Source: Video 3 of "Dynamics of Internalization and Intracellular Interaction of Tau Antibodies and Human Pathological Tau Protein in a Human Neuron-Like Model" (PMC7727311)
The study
The authors turn human SH-SY5Y neuroblastoma cells into neuron-like cells with retinoic acid and BDNF, load them with tau aggregates (PHF, paired helical filament-enriched tau) from human brain, and film how tau antibodies enter and meet the tau.

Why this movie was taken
It is the control with a non-specific mouse IgG1, to set beside two tau antibodies (4E6 and 6B2). Cells had 50 µg/mL PHF for 16 h, were washed, then got 20 µg/mL IgG1 within the first 5 min of observation. Single view, fluorescence over brightfield: blue, Hoechst (nuclei); green, PHF tagged with Alexa Fluor 488; red (presumably) IgG1 tagged with Cypher5E, a pH-sensitive dye described as fluorescing only in acidic compartments such as endosomes or lysosomes. Yellow suggests red-green overlap. Widefield, 60x oil lens; stated as one image every 5 min for up to 150 min, but the file has 37 frames, so exact timing is unsure. No clock or scale bar seen.

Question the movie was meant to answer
Does the control antibody signal change over time, where in the cells does it lie, and does it overlap with the PHF?

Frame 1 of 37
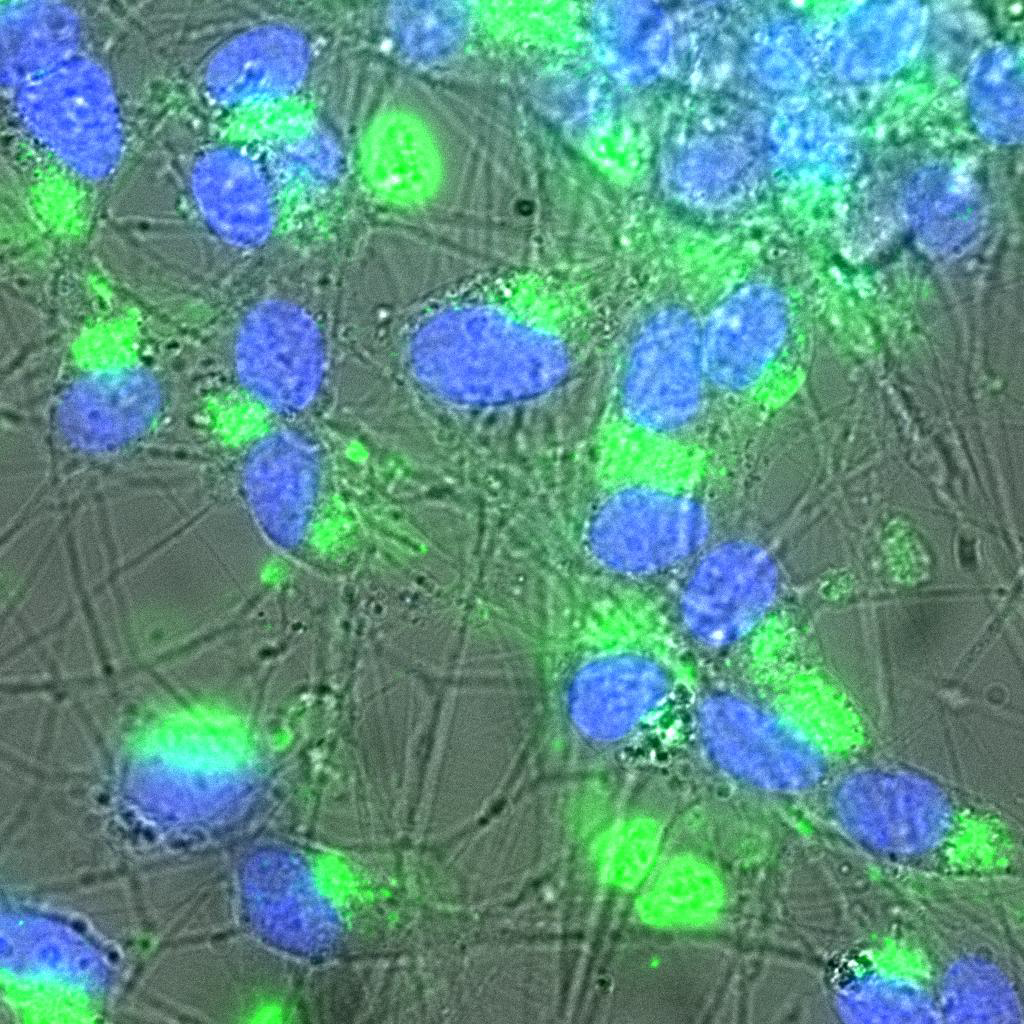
These SH-SY5Y cells, pushed toward a neuronal fate, have already taken up human tau aggregates and packed them beside their nuclei. PHF sits as a dense, granular cap against one side of most Hoechst-stained nuclei, with smaller spots scattered outward and along some processes. In many cells, endocytosed cargo is carried along microtubules toward the cell centre, where late endosomes and lysosomes gather, so these caps are probably crowded endolysosomes after 16 h of loading. The PHF tag does not itself show that, since Alexa 488 reports neither acidity nor whether the tau is still intact. Thin neurites cross between the cell bodies, consistent with differentiation, and some cells are piled into a clump. A few rounded bodies are filled with PHF signal but have no distinct nucleus; they may be dying cells or remnants.

The experiment asks whether an IgG1 with no tau target enters by background endocytosis, for instance fluid-phase uptake, and reaches the tau-filled compartments. Cypher5E should light up only once the antibody is in an acidic compartment. No such signal is evident now, so this is effectively the baseline. Antibody in the medium, on the surface or in still-neutral vesicles would be missed.

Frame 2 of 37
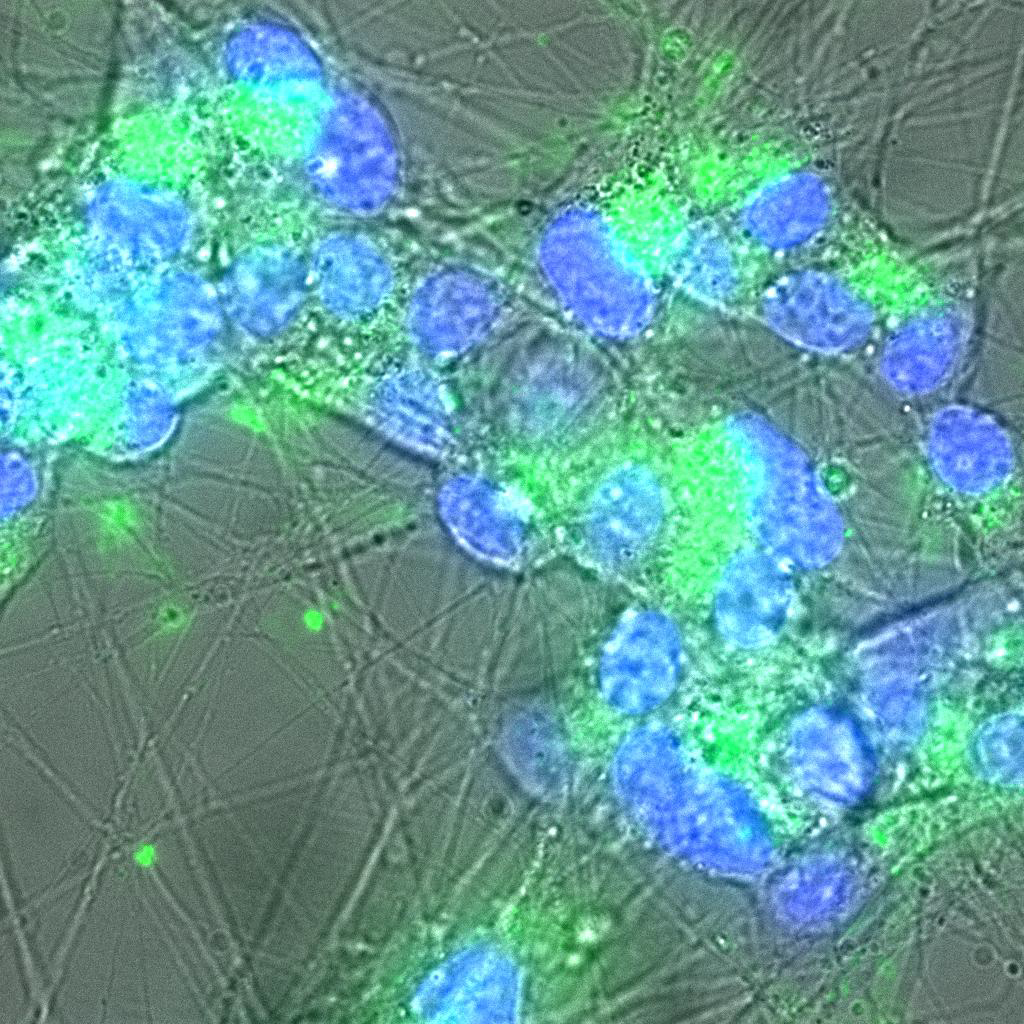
The interval cannot be read as cell behaviour, because these are different cells: neither the nuclei nor the neurite network match those seen before, and no cell could rearrange that much in one step. The view probably moved to another field, so frame 1 is a baseline only for its own cells.

This second group does show that the tau loading is general. PHF again fills granular areas beside and between nuclei, supporting the idea of cargo gathered in perinuclear endolysosomes. The cell bodies cluster tightly and send long neurites over open ground. Where PHF and Hoechst overlap in the thick clump, stacked cells in widefield explain it better than tau inside nuclei. Isolated PHF spots among the neurites could be cargo inside processes or aggregates stuck outside after washing.

No Cypher5E signal is evident here either, so acidified IgG1 is still undetected in both groups.

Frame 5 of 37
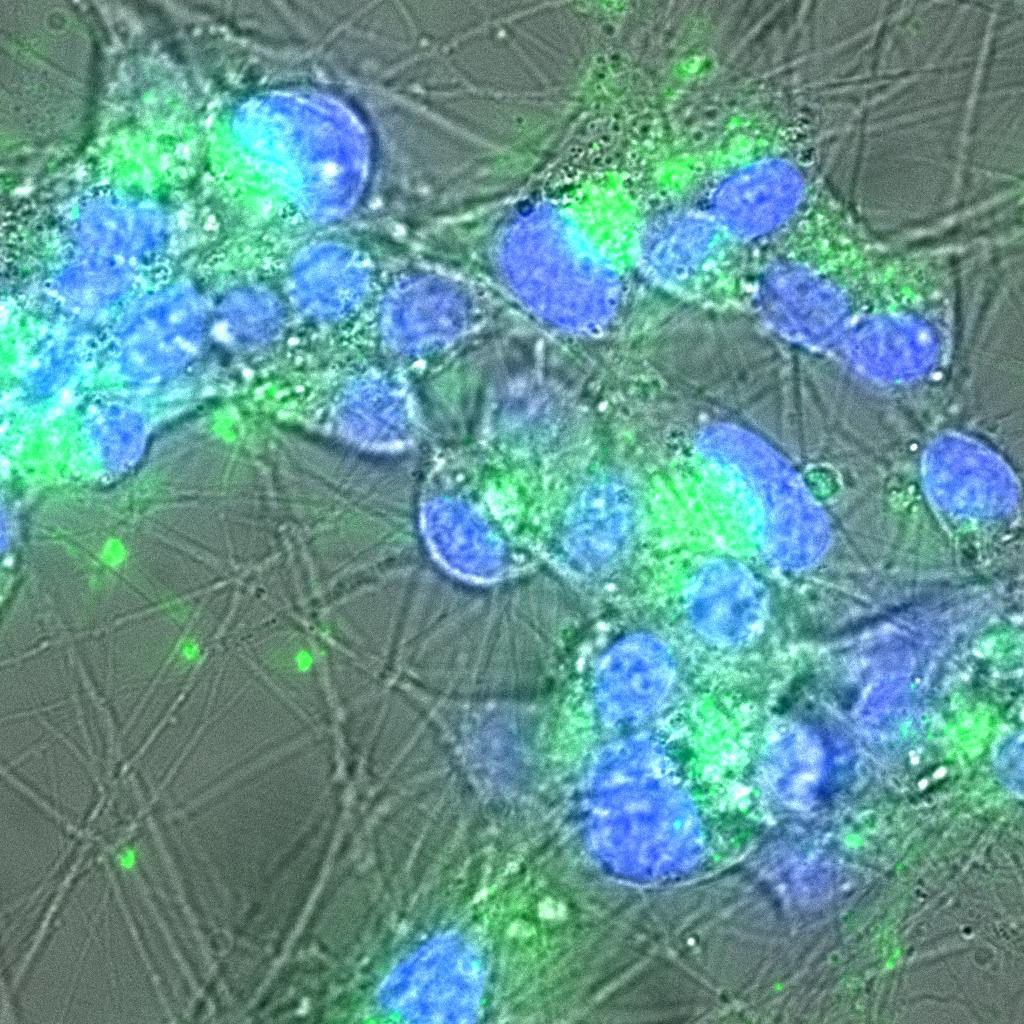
The cells are alive and mobile, sliding over one another inside the clump while keeping their tau cargo beside their nuclei. The same cells can be followed here. At the top of the left-hand group, two touching nuclei, each about as large as a whole neighbouring nucleus, draw together into one rounded outline around a PHF cap. Two nuclei moving across each other in a thick clump explain this best, since one nucleus could hardly shrink so far in a few frames. In the lower part of the clump, an elongated, indented Hoechst outline steadily becomes compact and broad; it may be a turning nucleus or a second overlapping pair. Cytoskeletal forces and pressure from neighbours could cause both changes, and neither shows the condensation or fragmentation expected of apoptosis.

Most PHF caps persist, but one at the edge of the upper row loosens from a dense mass into separate granules as two nearby nuclei come together. The vesicles may be spreading through flattening cytoplasm, or moving out of focus, so this does not show tau degradation.

Still no Cypher5E signal is evident, with or without PHF: any IgG1 taken up has not detectably acidified.

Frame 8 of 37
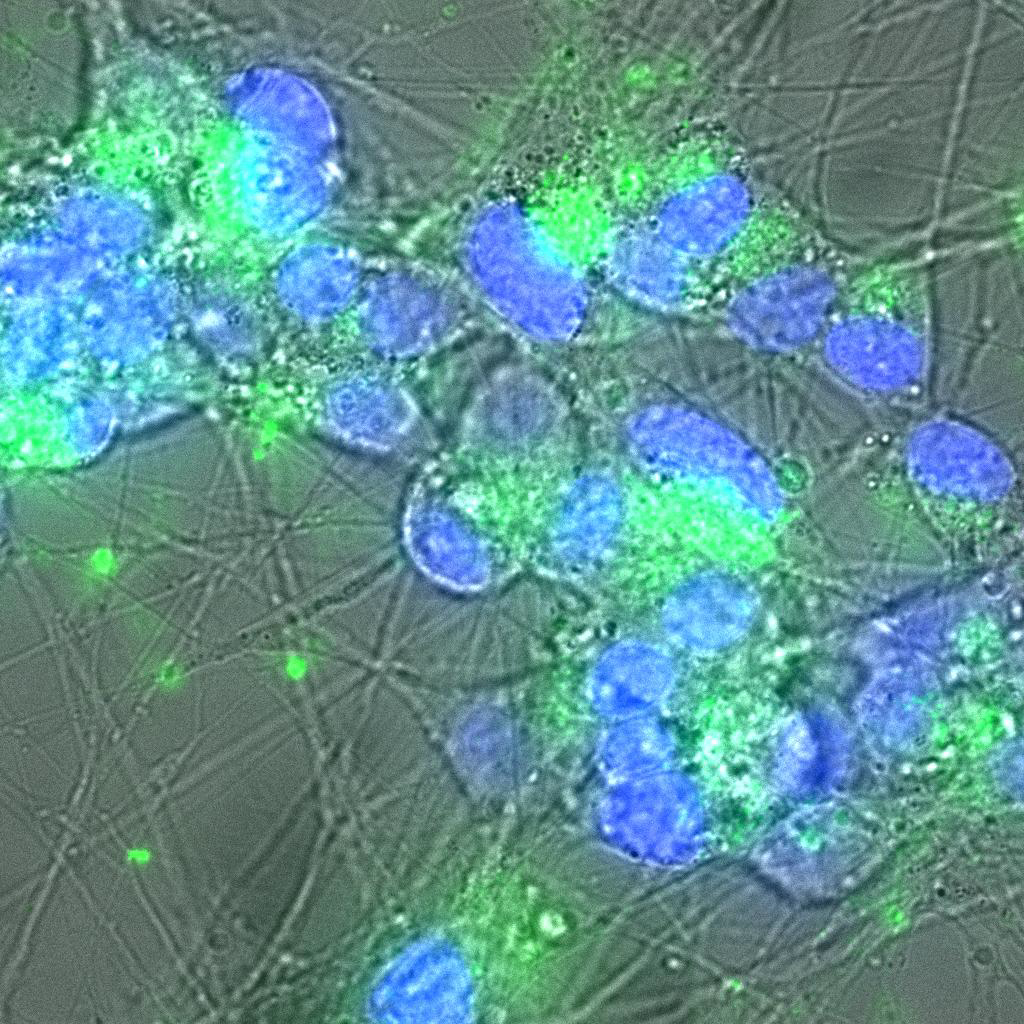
In the middle of the clump, a cell turns its nucleus and its tau store together. Its long, curved nucleus swings by roughly 30°, from steep to nearly flat, and the dense PHF mass stays in its concave side, moving from beside it to beneath it. The nucleus and this crowded cargo are probably held together by the microtubule network around the centrosome, with motors or cortical pulling turning both, although the whole cell body could be rotating.

Along the upper row, the loosened PHF now lies in two patches above neighbouring nuclei, which favours redistribution over loss.

The two nuclei that had overlapped at the top of the left-hand group begin to part, and the lower one carries the PHF along its side. The broad Hoechst outline in the lower stack also divides into two rounded parts, so it too is probably a pair of overlapping nuclei sliding apart, or a folded one. Without visible condensed chromosomes, mitosis is unlikely.

IgG1 still gives no evident Cypher5E signal, even at the dense PHF stores.

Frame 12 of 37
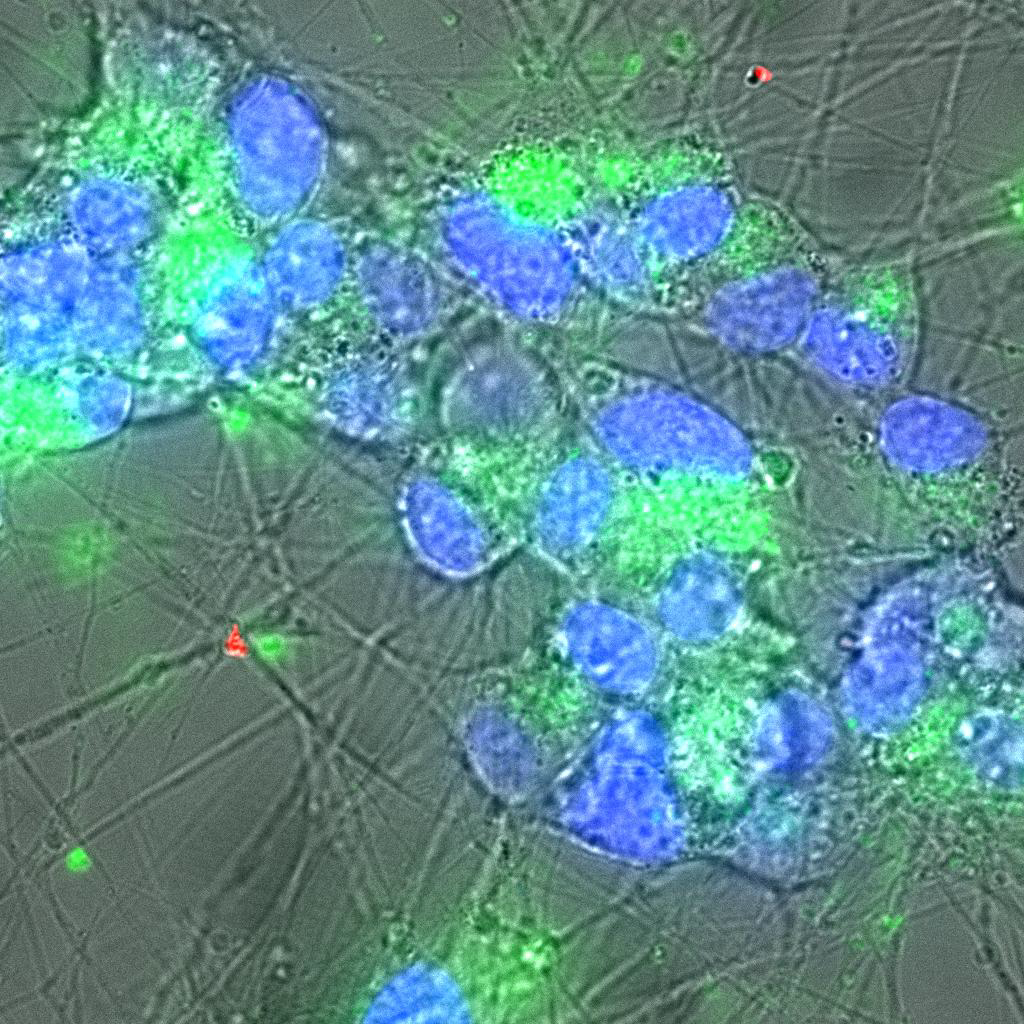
IgG1 still has not produced a convincing signal inside the cell bodies, although the first Cypher5E signals now appear outside them. A lobed, refractile clump that was not there before arrives among the neurites beside a PHF-bearing body, intensely labelled from the start, and then enlarges. This looks like settling, growing antibody aggregate rather than a vesicle inside a neurite, and it stays beside the PHF without clear overlap. A second signal appears late beside a dark particle over open neurites. At the outer margin of a cell in the right-hand group, another refractile particle attaches and shows a faint tint of signal by the end. The tau-filled perinuclear stores remain without IgG1 signal.

At the top of the left-hand group, the two nuclei separate completely: the lower one travels more than a nuclear length along the clump while its neighbour moves little. The adjoining PHF mass shifts the same way, suggesting the cell body is migrating with its cargo. In the lower stack, the uppermost nucleus moves off, while the two lobes below draw into one wedge-shaped outline. The upper row's bent nucleus straightens under its PHF cap, consistent with changing cytoskeletal or neighbour forces.

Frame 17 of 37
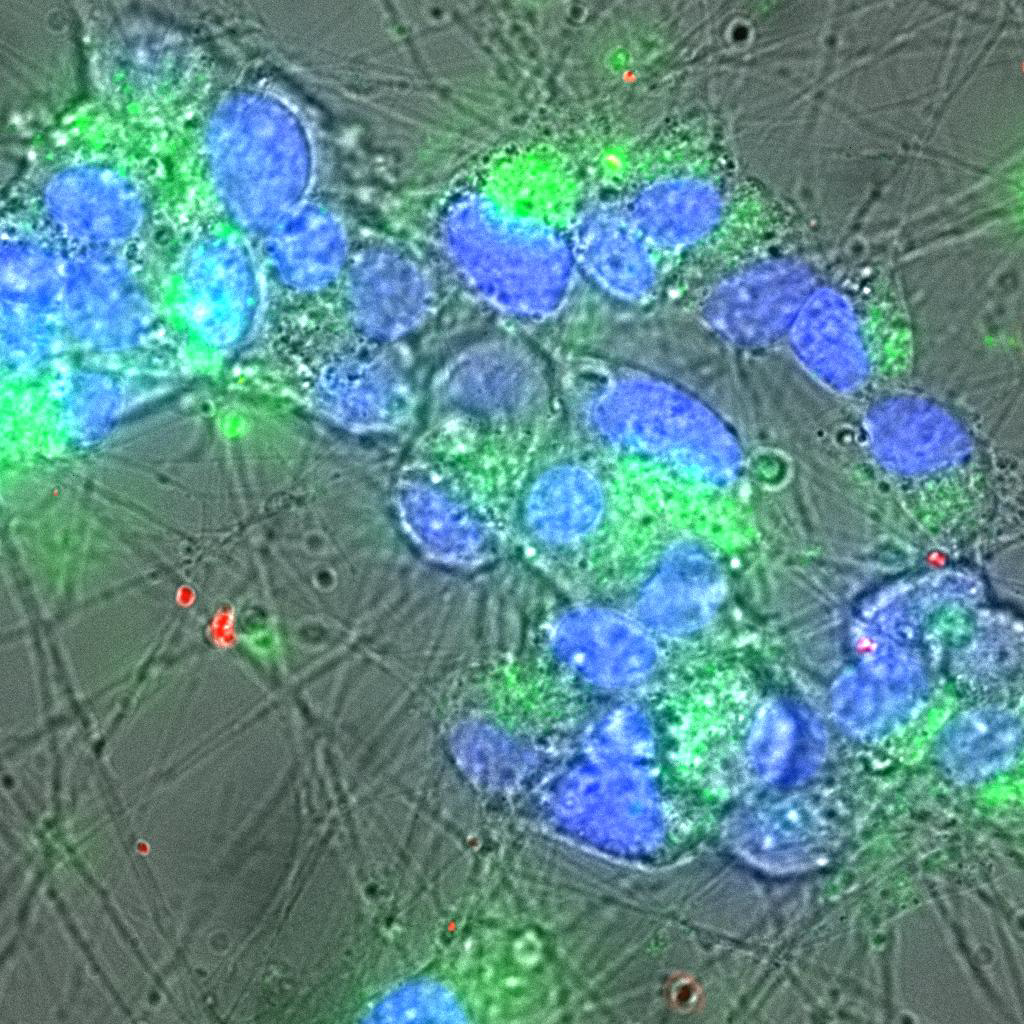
IgG1 now begins to give Cypher5E signal at a tau store, in one place only. In the upper row, a compact PHF body beside a nucleus gains signal gradually over the last frames while staying put. Slow brightening in place suits antibody acidifying together with tau in one compartment, making this the first candidate for co-localization, but widefield cannot exclude stacking or a surface aggregate.

Two spots in the right-hand group have a different origin. The refractile particle that had attached to a cell's outer margin brightens over several frames and is drawn inward between two nuclei, so it may be being engulfed and acidified, or merely carried on the surface. A second refractile particle brightens just as gradually while still lying outside that cell's upper margin. Gradual brightening alone is therefore not proof of an endolysosome. Most PHF stores still lack IgG1 signal.

Over the neurites, several more spots appear abruptly, some on refractile particles, strengthening the settled-aggregate reading.

The cells keep shifting. At the right of the upper row, a nucleus turns upright against its neighbour and its PHF stays on the outer side, again suggesting coupled movement. The wedge-shaped outline regains a cleft, so it is probably two overlapping nuclei or one folded nucleus.

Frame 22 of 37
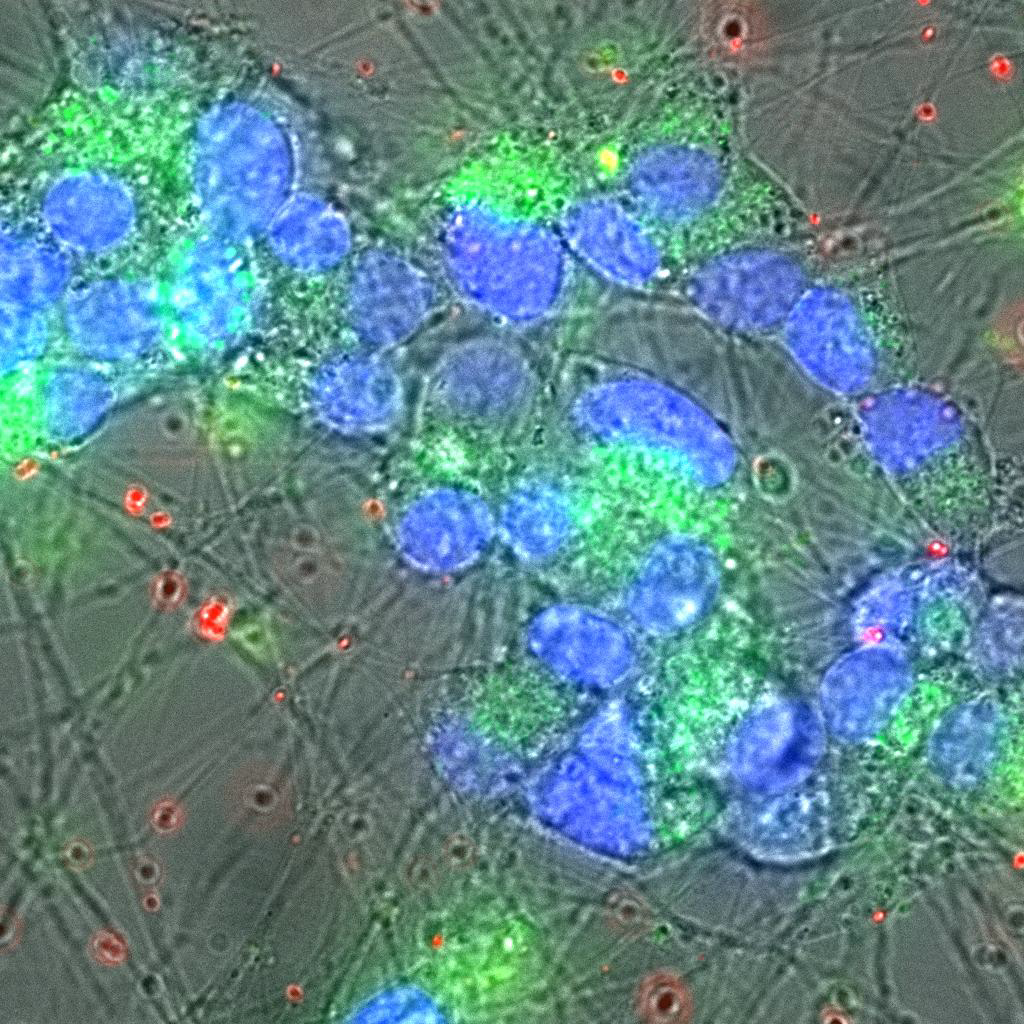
IgG1 signal now rises mainly outside the cell bodies, while the cells' tau stores stay almost free of it. Labelled particles over the neurite field increase from about ten to about thirty, and a few refractile particles that were already there without signal acquire a faint glow. One labelled particle lands on the round PHF-bearing body beside the central cells and moves around its surface between frames, so tau and antibody touch there without mixing. Together this favours antibody aggregates settling and sticking over uptake. Cypher5E may glow weakly without strong acidity, or the medium may be acidifying, so this signal does not prove endolysosomal delivery.

Cell-associated signal grows much less. The two spots in the right-hand group persist, and faint new ones appear late at the nucleus ending the upper row and over the nucleus under the large PHF cap. These could be early endolysosomes holding IgG1, or particles on the cell surface above. The PHF-overlapping spot in the upper row strengthens until about frame 20 and then holds, keeping it the best candidate for a shared compartment.

The large PHF cap flattens along its nucleus, and a tilted nucleus in mid-clump rounds up as its neighbour comes closer, so the cells are still remodelling.

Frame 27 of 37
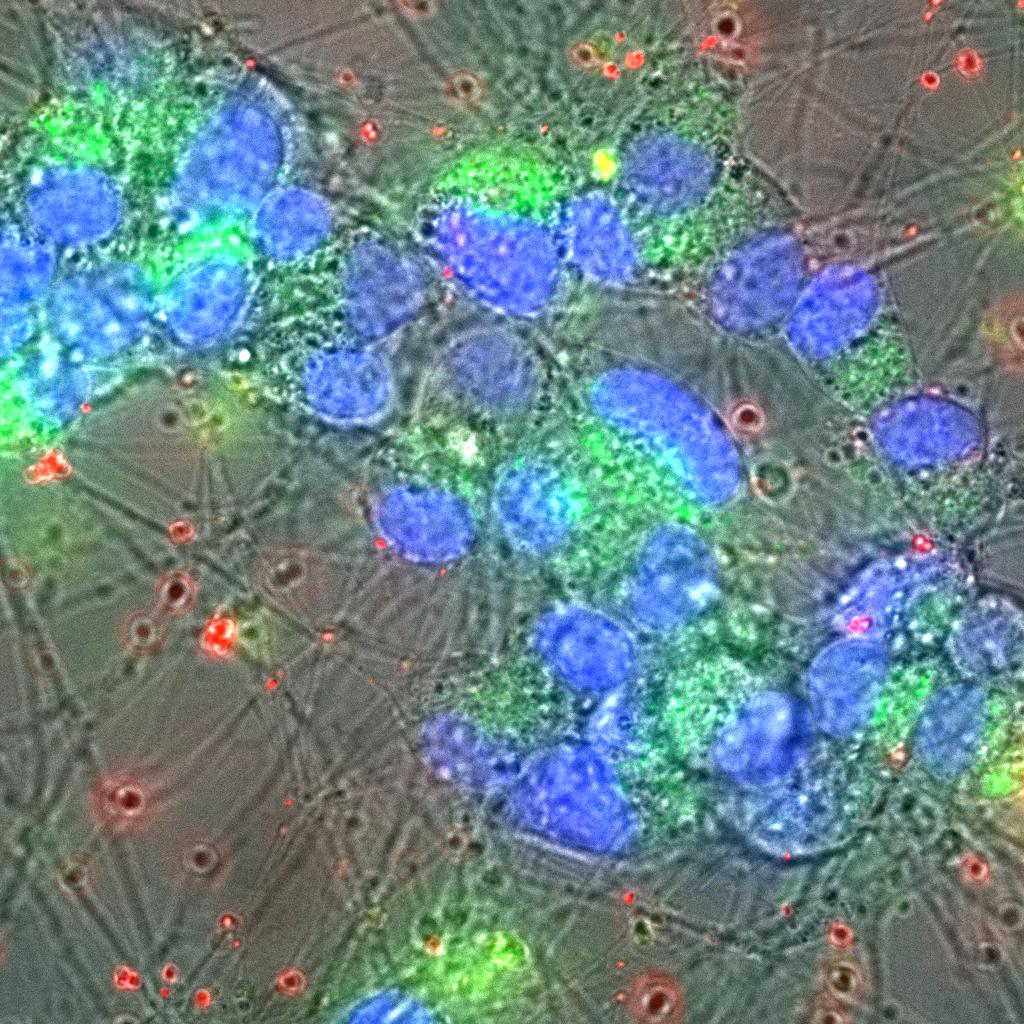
The antibody signal now spreads into the medium itself: the space between cells, level until shortly before, gains a diffuse Cypher5E glow as labelled particles rise from about thirty to about fifty. The glow may come from antibody in a slowly acidifying medium, or from particles above the focal plane. Over the neurites, labelled particles arrive, shift or vanish between frames, which suits loose, settling material better than neuritic cargo.

At cell bodies IgG1 still forms only small puncta, mostly apart from tau. They become clearer over the nucleus under the large PHF cap and along the margins of nuclei ending the upper row, while the right-hand group's older spots persist. This late, graded build-up fits low-level endocytosis into acidifying vesicles, though surface particles remain possible. The dense PHF caps remain largely unlabelled; the overlapping upper-row spot persists, and a new Cypher5E spot lies beside PHF in the right-hand group.

The long curved nucleus in mid-clump swings back by about 20°, and its PHF turns with it, supporting a physical coupling. Near the end of the upper row, a nucleus reverses its tilt while its PHF gathers beneath it. In the lower stack, the wedge resolves into a rounded nucleus and a narrow upper piece, favouring overlapping nuclei, although a folded lobe remains possible.

